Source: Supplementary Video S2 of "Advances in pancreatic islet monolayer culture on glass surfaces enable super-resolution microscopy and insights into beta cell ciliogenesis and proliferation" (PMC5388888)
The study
The authors disperse rat or human islets into single cells, seed them on coated glass coverslips in different culture media, and examine attachment, cell identity and function by live and super-resolution microscopy.

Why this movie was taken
It is one of a pair comparing calcium signalling in two media; this one is islet basal medium (RPMI 1640 with 10% serum), the other a neuronal medium. Neonatal (P5) rat islet cells on laminin-coated glass carry the cytosolic ratiometric calcium sensor YC3.6cyto, delivered by adenovirus under the rat insulin promoter so that beta cells express it. Calcium is read from the ratio of 535 to 480 nm emission; the movie is a single greyscale epifluorescence panel, and whether it shows one channel or a ratio is not stated. Labels name the solution: 2.5 mM glucose, then 16.7 mM glucose, diazoxide (opens ATP-sensitive K+ channels) and 35 mM KCl (depolarises), added by hand at 37 °C. Printed clock 00:00 to 31:04 min; roughly 4 s per distinct frame. Scale bar 20 µm.

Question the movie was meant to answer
How, if at all, does the sensor signal in these beta cells change under each solution, and how do the cells look and behave in this medium?

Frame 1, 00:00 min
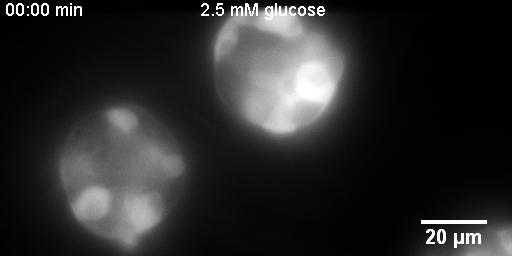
These neonatal rat beta cells are sitting in low glucose, where they should be electrically quiet, and they have gathered into compact, rounded clusters about 40 µm across rather than spreading singly over the laminin. The smooth, tight outlines suggest that cohesion between the cells outweighs their adhesion to the glass. Within each cluster, a few cell bodies about 10 µm wide carry much more YC3.6cyto than their surroundings, probably because the virus reached them unevenly and insulin promoter activity varies. The dimmer regions may be weakly expressing or non-beta cells, out-of-focus cells or a fluid space; one frame cannot separate these.

In a mature beta cell, glucose metabolism raises ATP/ADP, closes KATP channels and depolarises the membrane, so voltage-gated calcium channels open and calcium triggers insulin release. The experiment will drive this chain with 16.7 mM glucose, hold KATP channels open with diazoxide, then bypass them with KCl. At P5 the glucose-sensing steps are often immature, so KCl tests whether calcium entry works even if glucose does little.

This frame sets only a baseline: differences in brightness between cells mainly reflect sensor amount and thickness, not calcium, so the changes within each cell over time are what matter.

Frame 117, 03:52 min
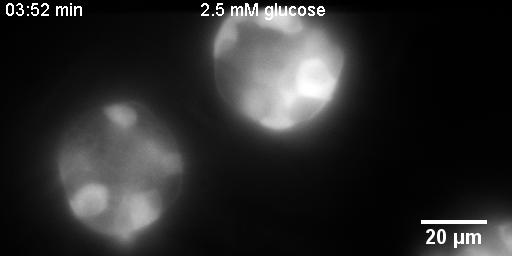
The beta cells stay quiet through nearly four minutes of 2.5 mM glucose, as expected if their KATP channels are largely open and hold the membrane below the threshold for calcium channel opening. No cell shows a distinct rise in YC3.6cyto signal, and the same cells remain strong or weak throughout, which supports reading those differences mainly as sensor amount and thickness. Any slight overall dimming is as likely to be bleaching or focus as falling calcium. Calcium spikes shorter than the sampling could be missed, and a single greyscale signal cannot give absolute calcium.

The clusters keep their smooth, rounded outlines and send out no visible processes onto the laminin, so cohesion still dominates over spreading. Both shift by a little under 1 µm in roughly the same direction, more like stage drift than migration. The brightest cell looks slightly more angular against its neighbours, perhaps from minor cortical adjustment or a change of focus. This gives a usable resting baseline for the glucose step.

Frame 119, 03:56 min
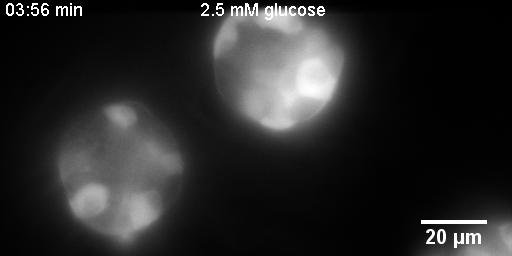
The beta cells remain at rest in 2.5 mM glucose. In this one 4 s step both clusters, and the group of cells at the field's edge, dim together by about 4%. Separate groups with different amounts of YC3.6cyto would not be expected to lower their calcium by the same fraction at the same moment, so lamp or exposure is a better explanation than physiology. No cell changes apart from its neighbours, and both clusters keep their outlines and cell arrangement.

In the brightest cell and in a strong expresser of the other cluster, a paler, rounded centre shows inside a brighter rim, more clearly in the brightest cell now that less of it reaches the top of the display range. This is probably the nucleus, since the cameleon is a large protein meant to stay in the cytosol, although a vacuole or overlap between cells could look similar. If so, the signal comes mainly from the cytoplasm around the nucleus, where calcium entering through the plasma membrane would be sensed.

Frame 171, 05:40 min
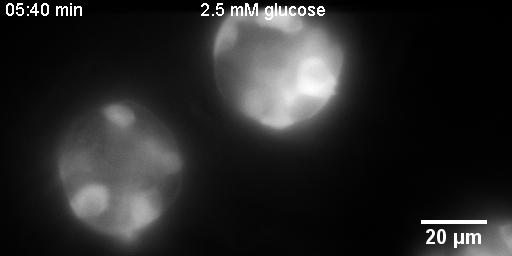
The beta cells remain at rest through another 1 min 44 s of 2.5 mM glucose. No cell shows a YC3.6cyto rise that stands out from its neighbours, and no signal spreads from cell to cell, as expected if open KATP channels keep the membranes hyperpolarised. This extends the baseline to nearly six minutes, though brief spikes between samples could still be missed.

The one local change is at the free edge of the brightest cell, where the outline becomes slightly uneven and a knob of about 1 µm or less appears by the end. It is probably a small bleb or ruffle made by the cortical actin, although a neighbouring cell's edge coming into focus could look similar. The cell's outer corner persists throughout, so its angular shape is probably real rather than an effect of focus.

Both clusters otherwise stay rounded, with no processes extending onto the laminin.

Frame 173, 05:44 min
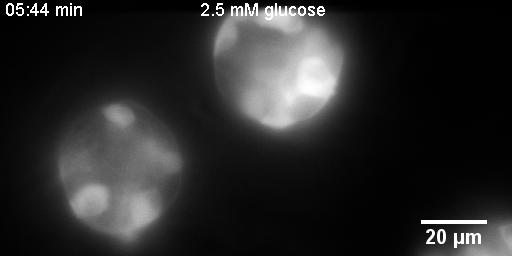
The beta cells are still at rest in 2.5 mM glucose. Over these 4 s both clusters, and the group at the field's edge, brighten together by 3 to 4%, almost exactly undoing the shared step down seen near 03:56. A change that reaches separate groups equally and at once is better explained by the lamp or exposure than by calcium entry, which would raise particular cells or clusters by different amounts. There is still no sign of the calcium entry that closing KATP channels would trigger.

The brightest cell keeps its uneven free edge, but the small knob neither grows nor retracts clearly and looks, if anything, less distinct. It is therefore uncertain whether this was a bleb or ruffle at all, and my earlier preference for cortical actin activity should be held more loosely. Both clusters stay compact, with no processes on the laminin.

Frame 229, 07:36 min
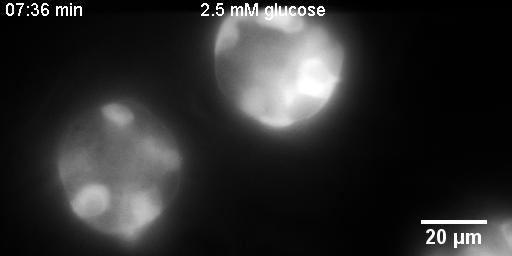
The beta cells still show no clear calcium response after more than seven and a half minutes in 2.5 mM glucose. No cell gives a distinct YC3.6cyto transient, and nothing spreads between neighbours. Both clusters and the group at the field's edge do brighten slowly together, by about 7 to 10%, nearly half of it in one shared step between the last two frames. A small rise in resting calcium is possible, but a drift this similar in separate groups is more likely to come from focus or illumination. In the brightest cell the paler centre becomes harder to see as the display nears its limit.

The clearer biological change is at this cell's free edge. The earlier knob is lost, and by about 06:56 a small point, roughly 1 µm long, sits farther along the edge at the outer corner, where it persists to the end. Because the change is local and shifts position, I now favour real edge activity again, probably a small actin-driven ruffle or bleb, over focus alone. It does not grow into a process, and both clusters stay compact.

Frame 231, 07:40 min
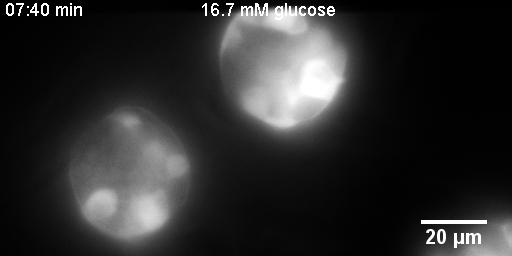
The beta cells have just been switched to 16.7 mM glucose, and what they show first is a mechanical disturbance rather than a calcium response. One cluster moves about 3 µm while its brighter neighbour moves only about 1 µm, so stage drift alone cannot explain it. The cluster that moved more also changes its view: one strongly expressing cell near its edge looks smaller and dimmer, another resolves into a round body, and a third brightens slightly. These mixed changes suggest that the cluster tilted or rolled as fluid was added by hand, with some focus change. This supports weak anchorage to the laminin and strong cohesion between the cells.

Four seconds is probably too short for glucose to be metabolised, close KATP channels and open calcium channels, so the YC3.6cyto differences here should not be read as calcium. A thin, faint rim now shows around the tilted cluster, probably flattened or weakly expressing cells enclosing a dimmer interior. Later changes in this cluster need comparison with this new position.

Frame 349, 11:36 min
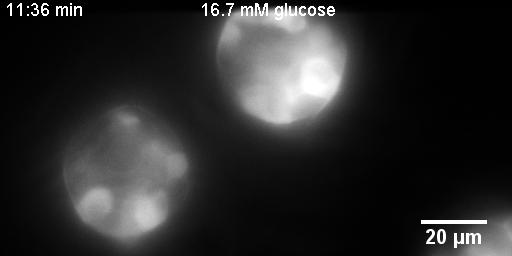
The beta cells begin to fire brief calcium transients under 16.7 mM glucose. YC3.6cyto first sinks by about 8% in both clusters and the edge group until about 08:50; in mature beta cells glucose can first lower cytosolic calcium as the ER takes it up, but shared dimming could also be focus or lamp. One cell at the brighter cluster's margin flashes alone at 08:36 and its edge roughens by 08:44. Then whole clusters rise by roughly 10 to 23% and fall back within 20 to 40 s: both near 09:20, the dimmer at 10:00, the brighter at 10:08, the edge group at 09:28 and 10:16, and the dimmer cluster and edge group again near 11:00. Staggered timing rules out a lamp flicker. Metabolism has probably closed enough KATP channels to open calcium channels in bursts, with gap junctions holding each cluster together, as in islets (PMC3855743). With YC3.6, calcium raises 535 nm and lowers 480 nm emission (PMC7641954), so a rise suits a 535 nm panel. The response starts within 1 to 2 minutes, so glucose coupling works at P5, at least in bursts.

The disturbed cluster settles within about a minute. Bumps of about 1 µm appear on the lower edges of both clusters around 10:00 to 10:16, with the transients, and are largely gone by 11:36, probably blebs. Neither cluster spreads.

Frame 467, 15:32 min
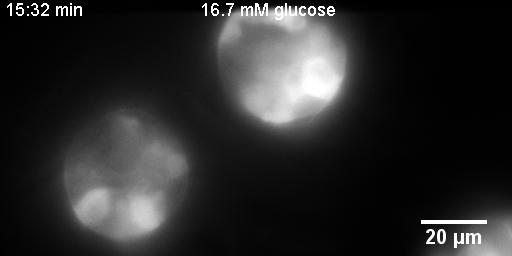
The beta cells keep firing calcium transients through nearly eight minutes of 16.7 mM glucose, each group on its own schedule. The dimmer cluster brightens near 11:48, 12:44, 13:52 and 14:48, the brighter one near 13:28, and the edge group at 12:24 and 14:48, by about 6 to 18% for roughly 20 to 40 s, with gaps of about a minute in the dimmer cluster. Cells within a cluster rise together while a neighbouring cluster often stays flat, as expected if gap junctions synchronise cells inside a cluster but not between clusters. Between transients the edge group's signal also climbs by about a tenth, perhaps a modest sustained calcium rise, though focus drift could look the same. The brightest cell's fuller look after 13:20 therefore probably includes calcium.

The cells remain mechanically active. The brightest cell's outer edge forms a point of 1 to 2 µm at 14:16, largely withdrawn by 14:52, which fits a short-lived actin-driven ruffle or bleb. In the dimmer cluster, one strong expresser gradually changes from rounded to wedge-shaped, tapering toward the cluster's margin, while a cell at the opposite end fades. Slow cell rearrangement or slight rolling of the cluster could produce both changes. Neither cluster spreads onto the laminin.

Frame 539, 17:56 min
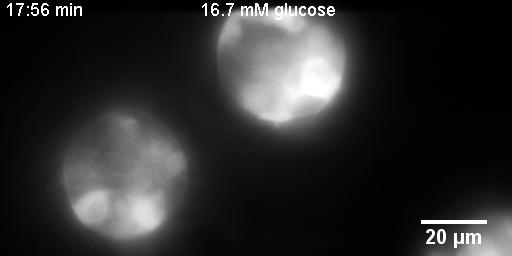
The beta cells fire again in 16.7 mM glucose, this time in both clusters together. From about 16:04 YC3.6cyto climbs, peaking at 16:20 in the brighter cluster (about 10%) and at 16:24 in the dimmer one (about 12%), while the edge group rises only 3 to 4%; all are back by about 16:44. Outlines stay in place, and the unequal sizes and the small lag argue against focus or lamp flicker. Glucose metabolism has probably again closed enough KATP channels to open calcium channels for some 40 s, with gap junctions coupling the cells inside each cluster. Glare from the strongest cell could exaggerate its neighbours' rise, and a single intensity signal cannot prove calcium. A weaker rise is under way at the last frame, 17:56. Transients are sparser than between 09:00 and 15:00.

Points of about 1 µm appear along the brighter cluster's edge from 16:16, during the rise, and come and go afterwards. They are probably blebs or ruffles, perhaps helped by calcium-driven cortical tension. Neither cluster spreads.

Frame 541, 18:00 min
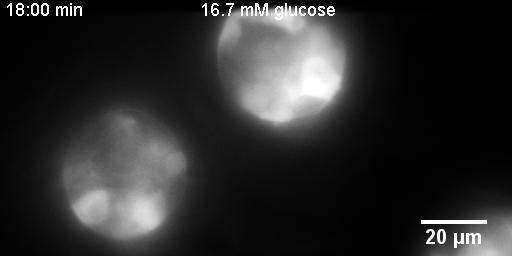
The beta cells are coming down from a brief, weak rise. YC3.6cyto had just increased to 17:56 in both clusters and the edge group, by about 7% in the dimmer cluster, 5% in the edge group and 3% in the brighter one, and over these 4 s each loses about 3 to 4%. The edges stay as sharp as before, so defocus does not explain the fall. The slower rise and return in the dimmer cluster, spread over several frames, fit a small calcium transient there, but the shared timing leaves room for a small change in illumination, so this is a weaker candidate than the rise near 16:20.

The wedge-shaped cell keeps its taper toward the cluster's margin, so that slow change of shape or tilt has held. Both clusters stay rounded and cohesive, with no processes on the laminin. After more than ten minutes in 16.7 mM glucose the cells respond in short bursts rather than a high, steady plateau.

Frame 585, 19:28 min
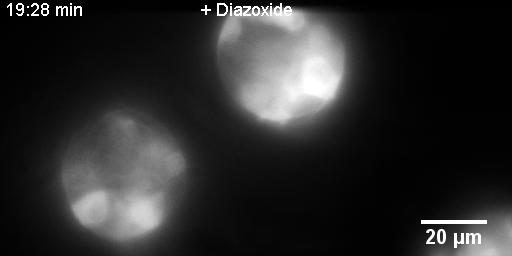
The beta cells have just received diazoxide, within the last 16 s, after nearly twelve minutes in 16.7 mM glucose in which they fired repeated short calcium transients. Since the weak rise near 17:56 they have been quiet, and the slight YC3.6cyto changes in both clusters stay within the variation between neighbouring frames. Diazoxide should hold KATP channels open and keep the membrane hyperpolarised even while glucose is metabolised, so the prediction is that the transients stop. Because the gaps between them had already lengthened to about a minute and a half, only several silent minutes would show this. Neither cluster shifts or tilts as it did when glucose was added, so this frame is directly comparable with those before it.

Cell edges remain active: the wedge-shaped cell shows a point of about 1 µm at its outer margin at 18:16, and the brightest cell one at 18:32. Each withdraws within about half a minute, fitting local blebs or ruffles rather than processes growing onto the laminin.

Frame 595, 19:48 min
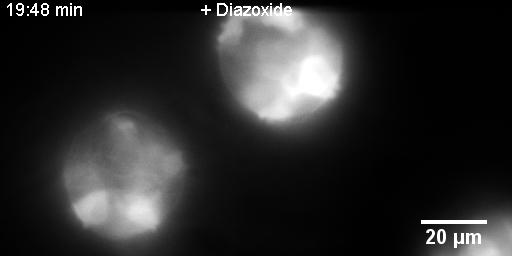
The beta cells give the largest calcium transient so far, and it is paired with a brief contraction. YC3.6cyto brightens by 19:32, about 16 s after diazoxide, peaks at 19:36 at about 15% in the brighter cluster and 27% in the dimmer cluster and the edge group, and has largely fallen back by 19:48. At the peak both clusters narrow by about 1 to 2 µm, then partly relax. As the signal falls, small blebs appear on the brightest cell's outer corner, a cell on that cluster's opposite side and the lower corners of the other cluster's strong expressers.

Calcium activating myosin through calmodulin would explain this order, with cortical tension and pressure pushing out blebs. Lamp flicker would not produce blebs, though crowding of the sensor could add brightness; the glucose transients showed no such narrowing.

Diazoxide should suppress such a rise, so the cells may have fired before the drug took hold, or responded to the addition itself. All three groups rise within the same 4 s, whereas most glucose transients were staggered between them, which suggests a shared trigger. The edge points after about 14:00 and 16:20 may likewise have followed calcium rises rather than being independent ruffling.

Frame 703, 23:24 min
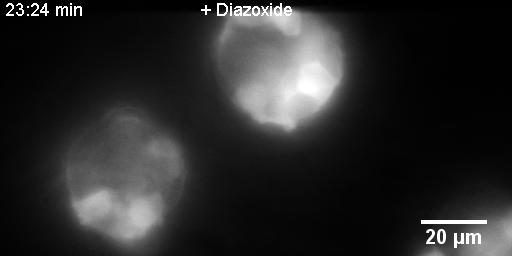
The beta cells finish recovering from the transient and then fall silent in diazoxide. Most of the YC3.6cyto fall is over by about 21:00, in the strong expressers and in the weaker cells of both clusters. The signal does not stop at its level in glucose: it settles about 8% lower in the brighter cluster and 14% lower in the dimmer cluster and the edge group. No transient follows for over three minutes, although gaps in glucose were usually 40 to 100 s. That is what open KATP channels should do, by ending the depolarisations and letting pumps and the ER lower calcium; the fast fall and near plateau fit this better than steady bleaching, though focus could contribute to the lower level.

The clusters also relax, the dimmer one widening again by about 2 µm before narrowing once more, as expected if myosin tension falls with calcium. The blebs at the brightest cell's outer corner largely smooth out, with smaller bumps returning near 22:12. One lower-edge cell in that cluster instead keeps its bumps and ends with a knob of 2 to 3 µm, so cortical activity outlasts the transient and need not follow calcium directly. Neither cluster spreads onto the laminin.

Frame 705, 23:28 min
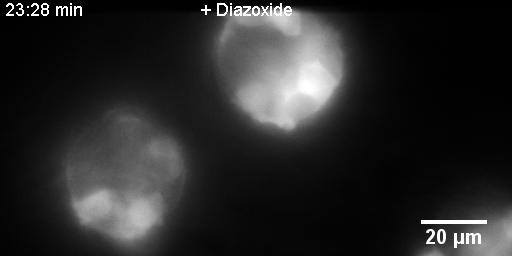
The beta cells remain quiet in diazoxide: over these 4 s neither cluster shows a new YC3.6cyto transient. Both clusters and the edge group dim together by about 3%, a shared step that is more likely lamp or exposure than calcium. Continued quiet fits KATP channels held open and the membrane kept below the calcium channel threshold, and it has now lasted longer than any gap between the transients in glucose.

The knob on the lower-edge cell is still there, perhaps slightly blunter. It neither clearly grows nor withdraws, so the cortex there holds its shape on this timescale without a visible calcium rise. Both clusters stay rounded and in place.

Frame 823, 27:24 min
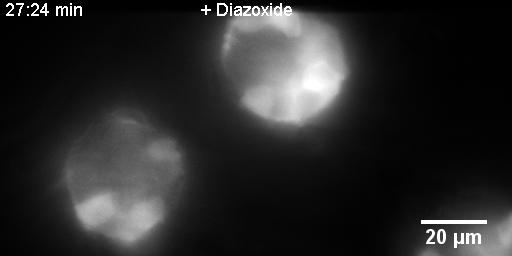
The beta cells stay quiet through another four minutes of diazoxide: no YC3.6cyto transient appears in either cluster, and small wobbles of under 3% are shared by both clusters and the edge group, as imaging fluctuations would be. In high glucose the same cells fired transients of about 6 to 23%, often a minute or so apart, so more than seven minutes of silence supports diazoxide holding KATP channels open and blocking the glucose-driven calcium entry. The thinning of transients after 15:00 means that some spontaneous decline cannot be excluded.

The cell surfaces keep remodelling. The lower-edge knob shrinks by 24:08, gives way to two small bumps at 24:48, and is largely gone by 26:08, so it behaves like a slow bleb or ruffle rather than a growing process. That cluster's lower margin draws in by about 2 µm while the other cluster barely moves, which argues against stage drift. One cell at its lower margin becomes pointed from about 25:28, and the rim on the far side becomes beaded. Resting actomyosin tension, perhaps Rho-driven, could reshape the cells without a visible calcium rise, though slight rolling could contribute. Neither cluster spreads onto the laminin.

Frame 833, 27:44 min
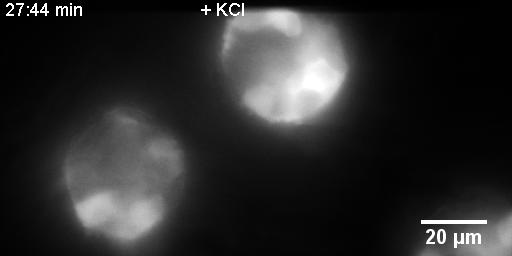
The beta cells have just received KCl, at 27:36, and by 27:44 they have not yet clearly responded. With diazoxide holding KATP channels open, the membrane should follow the potassium equilibrium potential, so raising outside potassium should open calcium channels without glucose metabolism. YC3.6cyto drifts up by about 3 to 7% in both clusters and the edge group over these 20 s, but part of this precedes KCl, and in the 8 s after it the change is no more than about 3%, close to the shared wobble seen in diazoxide. A first trace of depolarisation is possible, most likely in the dimmer cluster, but not established. With hand addition, the potassium may still be mixing in.

The clusters barely move from 27:24 to 27:44, by about 0.2 µm or less. The dimmer cluster's third labelled cell looks a little fainter and blurrier, probably a small focus change. Small bumps roughen both lower margins, but neither cluster visibly contracts.

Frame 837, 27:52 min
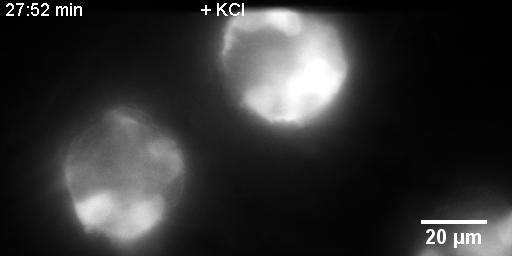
The beta cells now respond clearly to KCl: YC3.6cyto starts to climb steeply at 27:48, about 12 s after the change of solution. Both clusters rise together and by similar fractions, about 15% in the brighter and 18% in the dimmer one by 27:52, while the edge group lags by about 4 s and then rises about 14%. The clusters barely move and their outlines hold, so tilting does not explain it. Sustained depolarisation probably keeps voltage-gated calcium channels open and lets calcium enter faster than pumps and the ER can remove it. A rise that starts in strong and weak expressers of separate clusters together fits a solution that depolarises every cell, rather than a wave passing through gap junctions. These neonatal cells therefore have working calcium entry even with KATP channels held open.

The strongest expresser now saturates the display, hiding its peak, and its glare may exaggerate its neighbours' rise. Small bumps on both lower margins persist and look slightly rougher, consistent with calcium-driven cortical tension, but neither cluster contracts clearly yet.

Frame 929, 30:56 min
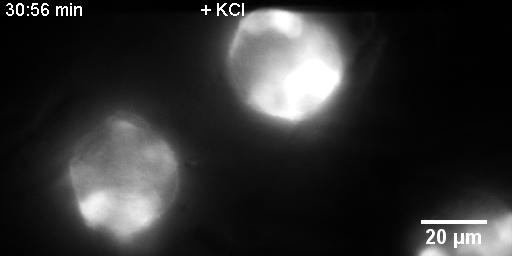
The beta cells hold their KCl response for three minutes. YC3.6cyto peaks near 28:08 to 28:16, about 25 to 40% above its level in diazoxide, eases within a minute, then stays steady with roughly two thirds or more of the rise remaining. The strongest expresser stays saturated, so its own time course is hidden. Unlike the 19:36 transient, which fell within seconds, this fits a membrane held depolarised, with some inactivation of calcium channels and then entry balancing removal.

Both clusters now contract, narrowing by about 3 µm, mostly by 28:24, and then stay compact. The narrowing starts after the signal has already risen. Sustained calcium could keep myosin active, as in the earlier transient. If the KCl was added on top of the existing salts, osmotic water loss would also shrink the cells, and crowding of the sensor could add brightness.

A faint, rounded body about 6 µm wide lies outside the brighter cluster's lower edge; it is hazy at first, clearest from 28:16 and fades by about 30:00, so it is more likely a fragment or dim body passing through focus than a bleb forming now. The beaded rim and lower-edge bumps largely smooth out, so surface blebbing subsides although the signal stays high. Neither cluster spreads onto the laminin.

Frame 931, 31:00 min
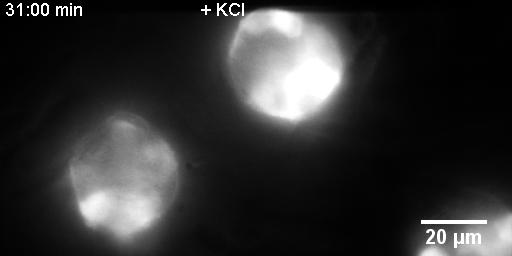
The beta cells stay in their KCl-depolarised state over these 4 s. The strongest expresser is still saturated with YC3.6cyto signal, and the strong expressers of the dimmer cluster keep theirs, so nothing suggests that calcium entry is failing or being overtaken by removal. Both clusters also hold their contracted size, with no new blebs and no relaxation.

The one difference is at the top of the dimmer cluster, where a thin, faint arc about 1 to 2 µm outside a brighter crescent becomes clearer. It was already faintly present, and the cluster's other edges sharpen slightly with it, so a small focus shift explains this better than a bleb growing in 4 s. The arc is probably the edge of a weakly expressing or flattened cell capping the cluster, or a broad, shallow bleb that formed earlier. It would fit the thin rim seen around this cluster after glucose was added.

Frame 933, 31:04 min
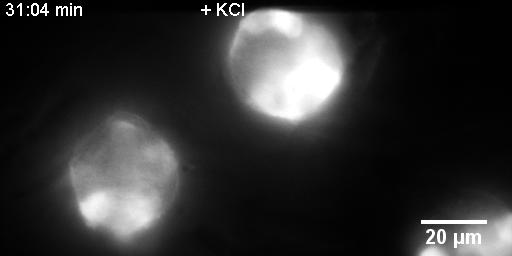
The beta cells end the movie still in the KCl-depolarised state: over these last 4 s the YC3.6cyto signal stays high in both clusters, and neither cluster relaxes from its contraction. The strong expressers of the dimmer cluster look slightly softer, no more than neighbouring frames usually differ, so this is not evidence of calcium falling. The faint arc capping that cluster keeps its position and width, which favours a settled cell edge or an old, shallow bleb over one growing now.

Across the movie, these neonatal cells are quiet in 2.5 mM glucose, fire repeated short transients in 16.7 mM glucose, give one large shared transient just after diazoxide and then fall silent, and show a lasting rise in KCl. That pattern suggests that glucose metabolism, KATP channels and calcium entry are already coupled at P5, in bursts rather than a strong plateau, although focus, contraction and saturation limit what this one intensity signal can prove. In this medium the cells remain in rounded, cohesive clusters and never visibly spread or send processes onto the laminin.

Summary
Beta cells couple glucose metabolism to calcium entry: ATP closes KATP channels, the membrane depolarises and voltage-gated calcium channels open. In 2.5 mM glucose (00:00 to 07:36) these neonatal cells gave no YC3.6cyto transient, only small shared steps that look like lamp or exposure changes. Adding 16.7 mM glucose at 07:40 tilted one cluster. From 08:36 one cell, and from about 09:20 whole clusters, fired repeated transients of about 6 to 23% lasting roughly 20 to 40 s, often about a minute apart and mostly staggered between groups; the last clear one was near 16:20, with a weak one at 17:56. About 16 s after diazoxide all groups brightened together, peaking at 19:36, and both clusters narrowed. The signal then fell below its level in glucose by about 21:00 and stayed silent until KCl. KCl, added at 27:36, raised the signal steeply from 27:48 in both clusters; it peaked near 28:12, eased and stayed high to 31:04. Both clusters contracted by about 3 µm. Small blebs or ruffles came and went, but the cells remained in rounded, cohesive clusters.

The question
The movie answers most of it. Low glucose is quiet. High glucose evokes repeated calcium transients rather than a strong plateau, so glucose coupling works at P5 although neonatal rat beta cells are described as failing to raise insulin secretion in high glucose (PMC11178159); calcium bursts need not mean mature secretion. Diazoxide is followed by nearly eight silent minutes, where gaps had usually been 40 to 100 s, which supports KATP channels driving the transients, although they had already thinned and the 19:36 event came after the addition. KCl gives the largest lasting rise. The panel behaves like single-channel intensity, and its rise suits 535 nm emission, which goes up with calcium in YC3.6 (PMC7641954), so focus, contraction and saturation limit amplitudes. In this medium the cells stay compact and do not spread. In the companion movie in neuronal medium the cells lie flat with processes and also fire in glucose, so the visible difference between these two fields is mainly in shape.

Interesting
First, each cluster fires as a unit but often out of step with its neighbours (09:20 to 14:48). Gap junctions can synchronise cells within a cluster but cannot join clusters that do not touch. I am fairly confident of this; a gap junction blocker should break up each cluster's transient, and the true ratio would exclude movement.

Second, all groups brighten within the same 4 s at 19:36, just after diazoxide, more than in any glucose transient. A shared trigger such as flow, temperature or a secreted signal is likelier than coincidence. Neither companion movie shows a comparable spike on adding diazoxide, so the drug itself is a less likely cause. Test with vehicle-only additions and perfusion.

Third, the clusters contract at 19:36 and lastingly in KCl, but not during the glucose transients. Calcium may activate actomyosin only when the rise is large, or osmotic shrinkage may narrow them in KCl. In the companion neuronal-medium movie the cells withdraw their processes already during diazoxide, so drawing in need not follow calcium. The contraction is fairly certain, its cause is not. Test with isosmotic KCl, nifedipine or blebbistatin.

